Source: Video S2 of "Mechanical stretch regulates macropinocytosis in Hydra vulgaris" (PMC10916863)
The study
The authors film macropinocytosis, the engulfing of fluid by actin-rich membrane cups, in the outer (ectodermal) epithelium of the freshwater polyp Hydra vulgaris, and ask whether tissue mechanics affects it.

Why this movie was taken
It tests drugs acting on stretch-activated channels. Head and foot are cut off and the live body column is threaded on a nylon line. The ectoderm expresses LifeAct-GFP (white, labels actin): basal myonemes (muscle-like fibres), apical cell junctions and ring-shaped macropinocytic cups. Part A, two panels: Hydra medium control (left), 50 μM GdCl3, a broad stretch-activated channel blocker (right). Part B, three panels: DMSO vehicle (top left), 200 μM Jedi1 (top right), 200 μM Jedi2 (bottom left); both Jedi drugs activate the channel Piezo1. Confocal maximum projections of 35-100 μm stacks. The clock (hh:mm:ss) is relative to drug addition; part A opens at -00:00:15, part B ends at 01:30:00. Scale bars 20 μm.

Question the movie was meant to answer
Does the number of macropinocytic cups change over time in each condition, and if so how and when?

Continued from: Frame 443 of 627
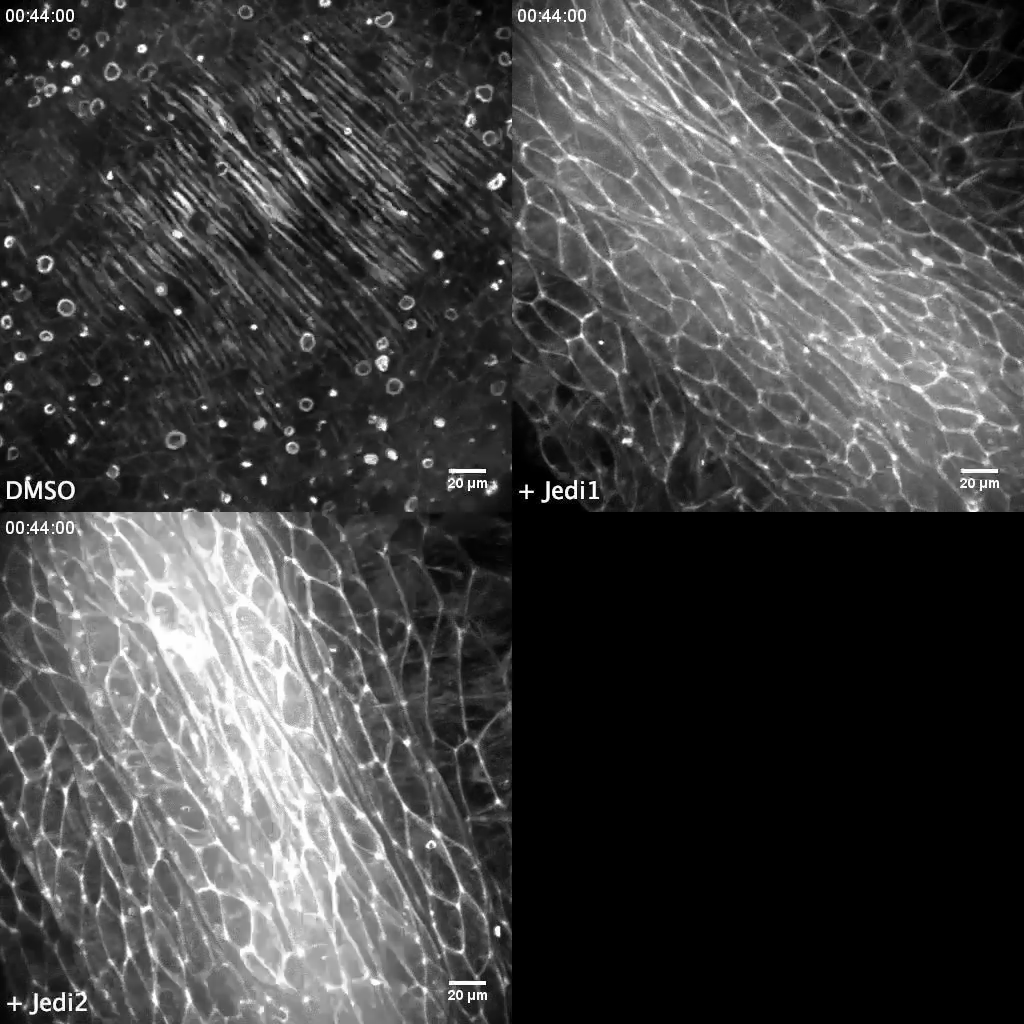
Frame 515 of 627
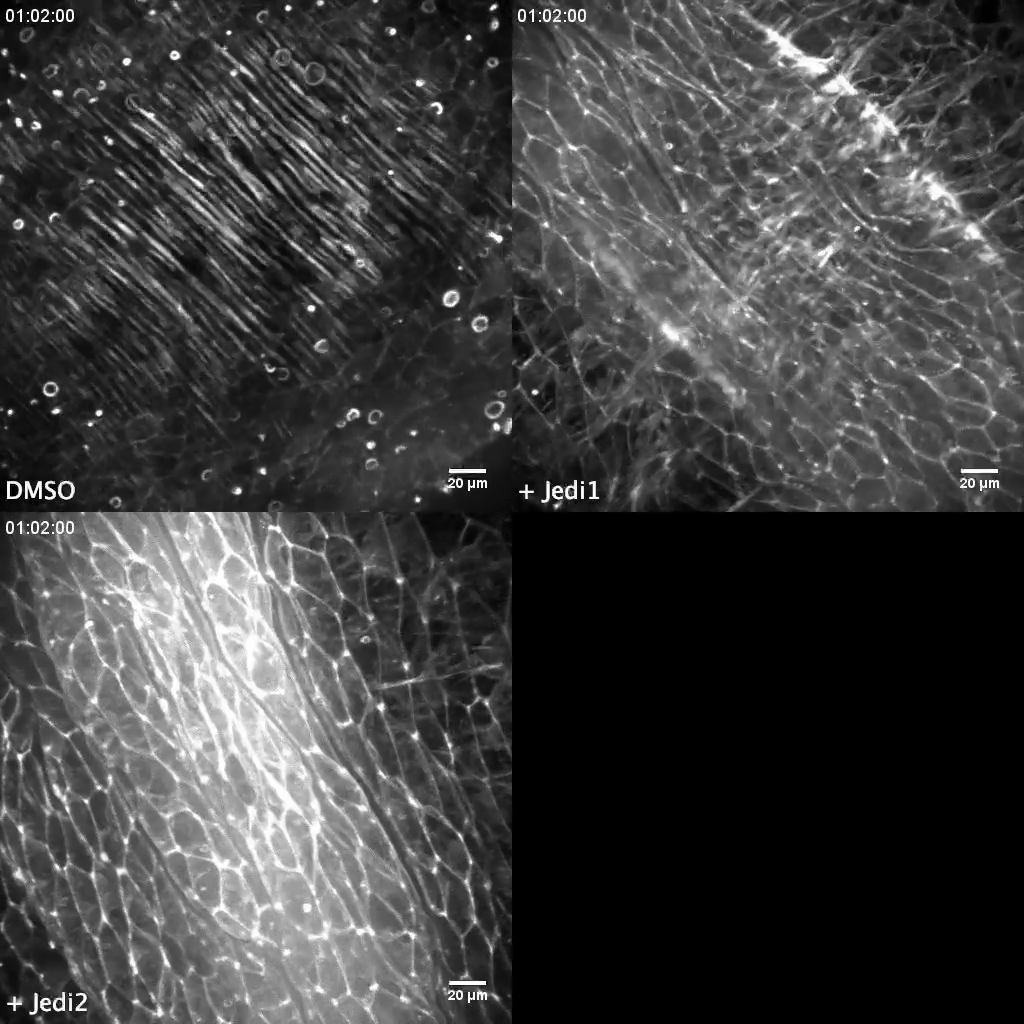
The Jedi1-treated ectoderm loses its orderly actin organisation late in this interval, with no recovery of cups. Its cells keep clear junctions until about 56 minutes. By 59:00 tangled actin appears along one flank, and by 1:02 short, irregular streaks obscure many junctions between two bright bands running along the cells' long axes. The streaks could be myonemes breaking up, or contracted basal fibres brought into view as the sheet folds or thins; the bands may be fold edges. I earlier favoured transient remodelling over progressive damage in this tissue; that now looks less secure, so late cup loss here may partly reflect stress.

Jedi2-treated cells stay suppressed with largely intact junctions and only a few small rings or spots, so suppression does not require such disorder.

DMSO cells vary rather than decline steadily: roughly 60-70 cups at 48-52 minutes, 75-80 at 55-58 and about 60 at 1:02. Myonemes occupy much of the projection throughout, so missed apical surface may explain part of the variation. Open rings up to 11 μm show that cup assembly continues.

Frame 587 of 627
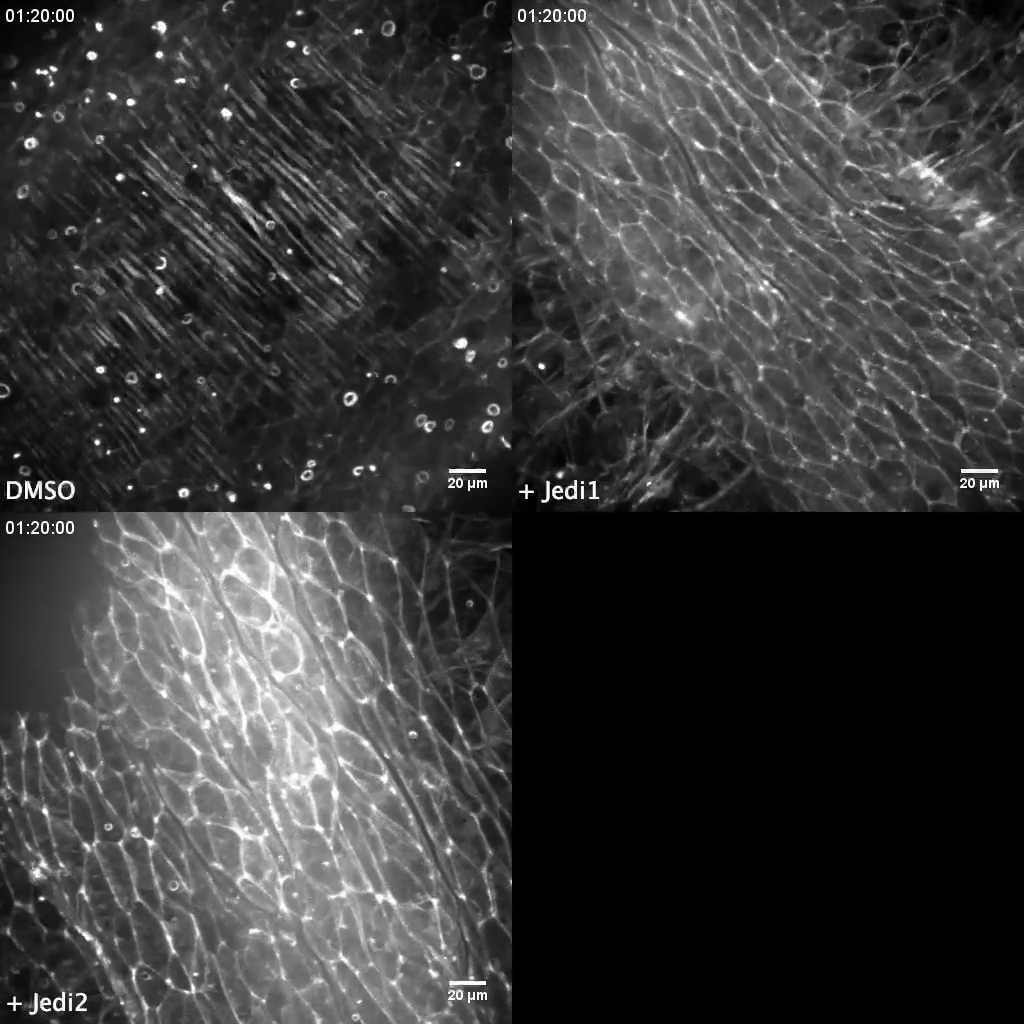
The Jedi1-treated ectoderm regains an orderly actin pattern without resuming macropinocytosis. Its streaks brighten until about 1:11-1:14, lining up across the cells' long axes, then recede; by 1:20 continuous junctions on elongated cells cover the same region. The streaks were therefore probably intact basal myonemes brought into the projection as the sheet bulged or tilted, so my suggestion of myoneme breakup and stress-related cup loss now looks unlikely. A few small rings and spots appear around 1:14, but cups remain almost absent.

Jedi2-treated cells show slightly more small rings and spots, roughly ten against about five, mostly 4-6 μm wide. That could be a weak, late escape from suppression, but it is far below the baseline of 50-60. From about 1:14 a featureless gap opens at one flank, ending in cut-off junctions. The tissue has probably left the imaged depth there, though local cell loss is possible.

DMSO cells fluctuate between about 50 and 80 cups and end near 65-70. Their myonemes remain prominent at 1:20, so some apical surface is probably still missed and no clear trend can be claimed.

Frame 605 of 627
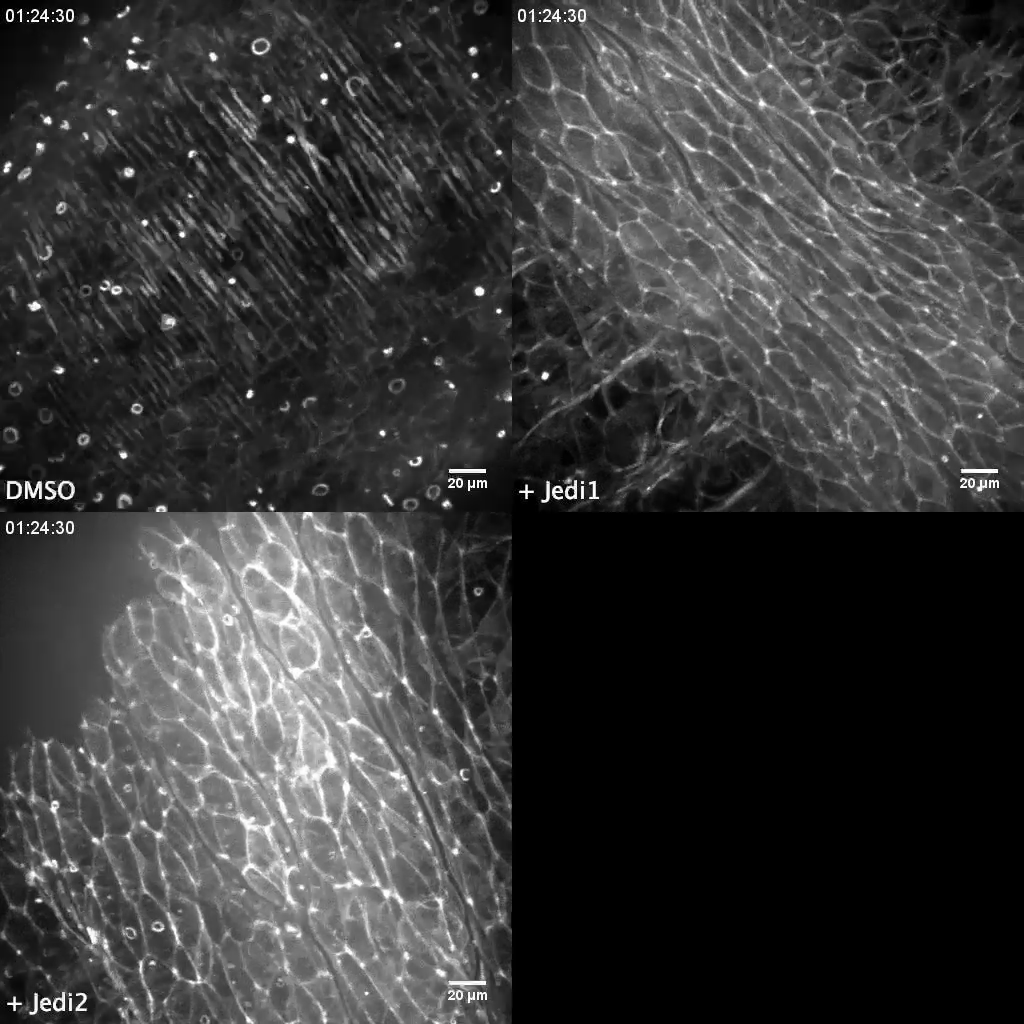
The vehicle-treated ectoderm keeps macropinocytosis running at a steady pace, while both Piezo1-activated tissues remain suppressed almost to the end. DMSO cells hold about 70 cups. One can be followed against the myonemes: a faint ring at 1:22:30 widens to roughly 12 μm by 1:23:30 and has condensed into a smaller bright structure by 1:24:30. That two-minute sequence fits a rim extending and then constricting, though sealing is not shown. Between 1:23:30 and 1:24:30 the tissue moves about 25 μm across its myonemes, so the column probably rolled on the line rather than shortening.

Jedi2-treated cells still carry about ten rings and spots. Several lie in new places, so a few cups seem to keep starting and finishing, but the slight late increase is not building into recovery.

Jedi1 cells remain nearly cup-free. The last bright streaks at their flank fade by about 1:22 beside continuous junctions, further supporting myonemes leaving the projection rather than damage.

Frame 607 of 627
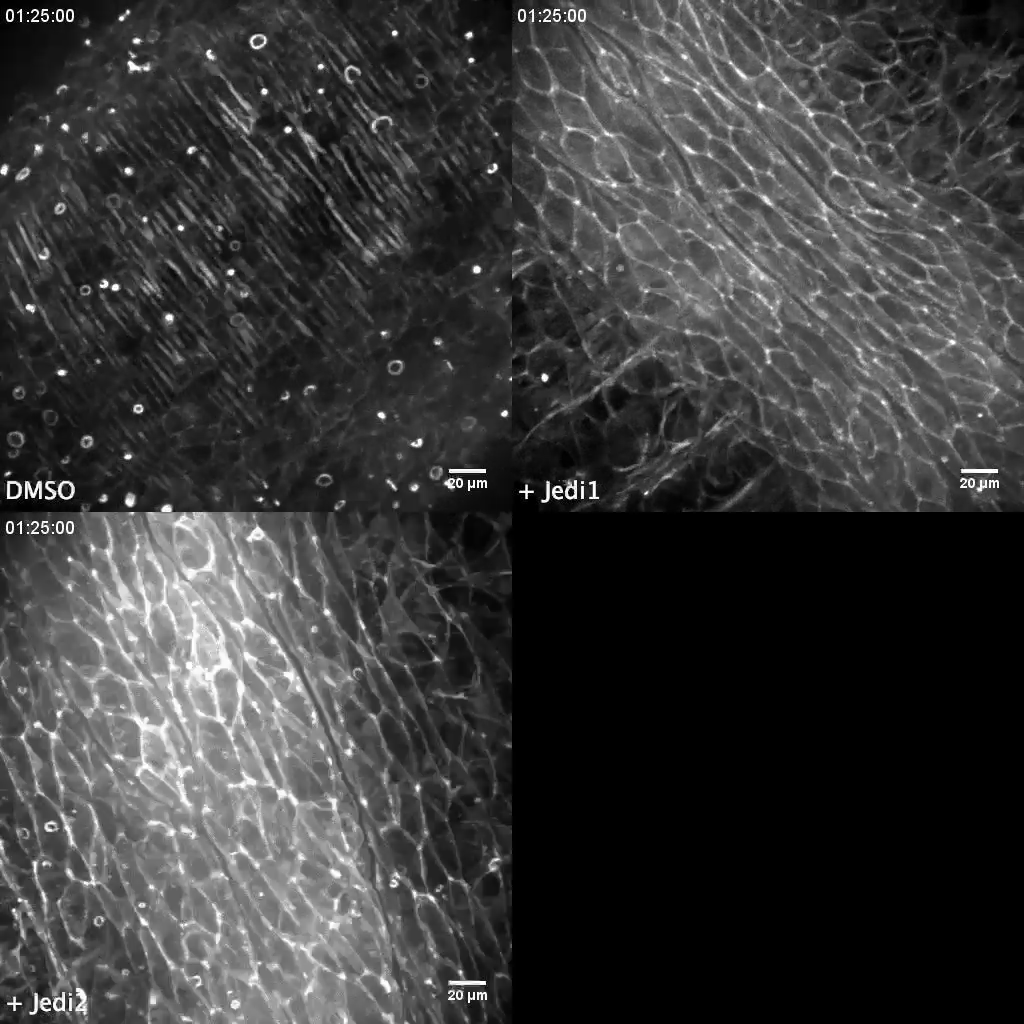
The Jedi2-treated ectoderm is carried about 75-80 μm in 30 seconds, its largest slide yet, and macropinocytosis stays suppressed. Neighbouring cells move together and keep their elongated outlines, so the force came from outside this patch. The displacement runs mostly along the cells' long axes, across their presumed myoneme direction, so the column probably rolled on the nylon line or bent after contraction elsewhere. Two adjacent rings travel with their cells, and cells newly brought into view carry only a few small rings or spots, keeping the total near ten.

The featureless gap leaves the field, and cells now fill its former position. A fixed depth limit fits this less well than a gap carried with the tissue, but a change in depth would look the same, so local cell loss remains unresolved.

DMSO cells hold roughly 65-70 cups; wide rings persist and a new one appears over the myonemes. Jedi1 cells are almost still and nearly cup-free.

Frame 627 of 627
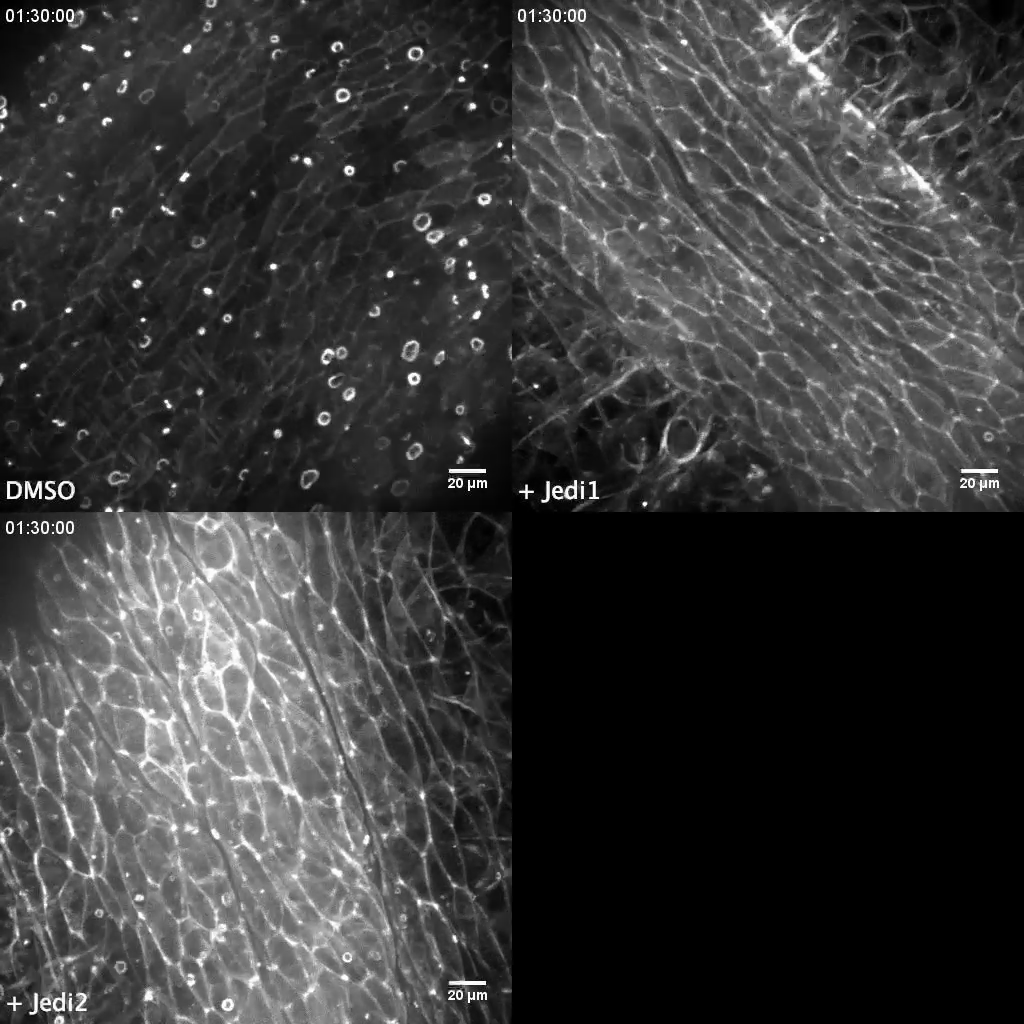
The vehicle-treated ectoderm ends with macropinocytosis still vigorous, while Piezo1 activation remains suppressive at 90 minutes. DMSO cells carry roughly 80-90 rings and spots, up from 65-70, with many open rings clustered on one flank. As myonemes leave the projection, clearer apical junctions show cells elongated across the former fibre direction, probably because the column is contracted. Some of the gain may be newly visible surface, but abundant cups on such stretched cells weaken contraction alone as the cause of Jedi suppression. Sustained tension remains possible.

Jedi2-treated cells now show about 15-20 small rings and spots, so partial escape is more plausible than I judged, though still far below baseline. A featureless patch slowly reopens at the same flank from about 1:28, now over cells that were intact at 1:25; loss from the imaged depth is therefore likelier than a lasting wound. Jedi1 cells stay nearly cup-free; the bright band developing along their flank from 1:27:30 is probably a fold or contracted myonemes.

Overall, cups rose in medium and GdCl3, fluctuated but stayed high in DMSO, and collapsed within ten minutes of either Jedi drug. This fits Piezo1 activity restraining initiation; gadolinium's own effect remains unproven.

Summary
The Hydra ectoderm is one layer of epitheliomuscular cells. LifeAct-GFP marks its apical junctions, basal myonemes and the actin cups that probably engulf fluid. In DMSO, rings widened, then condensed into spots within about two minutes, as expected of closure, while some cups lasted several minutes.

In part A, the control rose from about 10 cups to 35 by 18:30 and 45-55 by 40:00, through repeated brief contractions. The GdCl3 tissue rose from about 20 to 50, then 85-100, with some spots persisting over five minutes. In part B, all tissues began with 50-75 cups. DMSO dipped as its view changed, peaked near 120 at about 13 minutes, then fluctuated between about 50 and 90. In both Jedi tissues cups remained plentiful until 7:00; Jedi2 was nearly empty by 8:00 and Jedi1 by 9:30. Their columns changed shape strongly at the same time, probably contracting. Jedi1 stayed almost empty; Jedi2 crept from about five to 15-20 by 1:30:00. Intact junctions argue against gross damage. Piezo1 activation probably stops new cups starting; whether existing ones finish or collapse is unclear for Jedi2.

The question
Yes, cup number changes, and the movie answers partly. It is clear for Jedi1 and Jedi2: both collapse between about 7 and 9:30 after addition and stay suppressed to 90 minutes, with a weak late Jedi2 escape, while DMSO fluctuates but stays high (frames 269, 293, 299, 305, 341, 443, 627). It is less clear for GdCl3. Cups increase four- to fivefold, edging up from about 7:30, but the control rises by a similar factor from about 10:30, and both gain most after 13 minutes (frames 61, 73, 101, 113, 145, 217). GdCl3 ends with more cups, but began with twice as many. One animal per condition, approximate counts and shifting views prevent a firm conclusion about gadolinium, or proof that Piezo1 mediates the Jedi effect.

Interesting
First, Jedi suppression is delayed, then abrupt. In the study's companion calcium movie, GCaMP6s signal also rises only after minutes, steeply at about 4-6 in Jedi1 and about 9 in Jedi2, but not in DMSO. Delayed calcium entry could therefore explain the delay, although those are different animals and Jedi2's timing does not match exactly. Imaging calcium and LifeAct together, with Piezo1 knockdown, would test it. I am confident of the delay, not its cause.

Second, compact spots in GdCl3 can sit on the same cells for over five minutes. About a fifth of the structures followed there were still present four minutes later, against about a tenth in DMSO. Blocking channels might slow cup clearance as well as raise initiation. My confidence is low, because view and baseline differ; tracking single cups with dextran would test it.

Third, cell elongation across the myonemes, probably reflecting contraction, coexists with many cups: in both Jedi tissues before addition, in the control at 39:30 and in DMSO at 90 minutes. Contracted shape alone is therefore probably not what stops cups. The study's companion inflation movie shows fewer cups in stretched spheroids than in mock-inflated ones, so tension could still matter. My confidence is moderate, because tension was not measured. Blocking contraction during Jedi treatment, with membrane-tension probes, would test this.

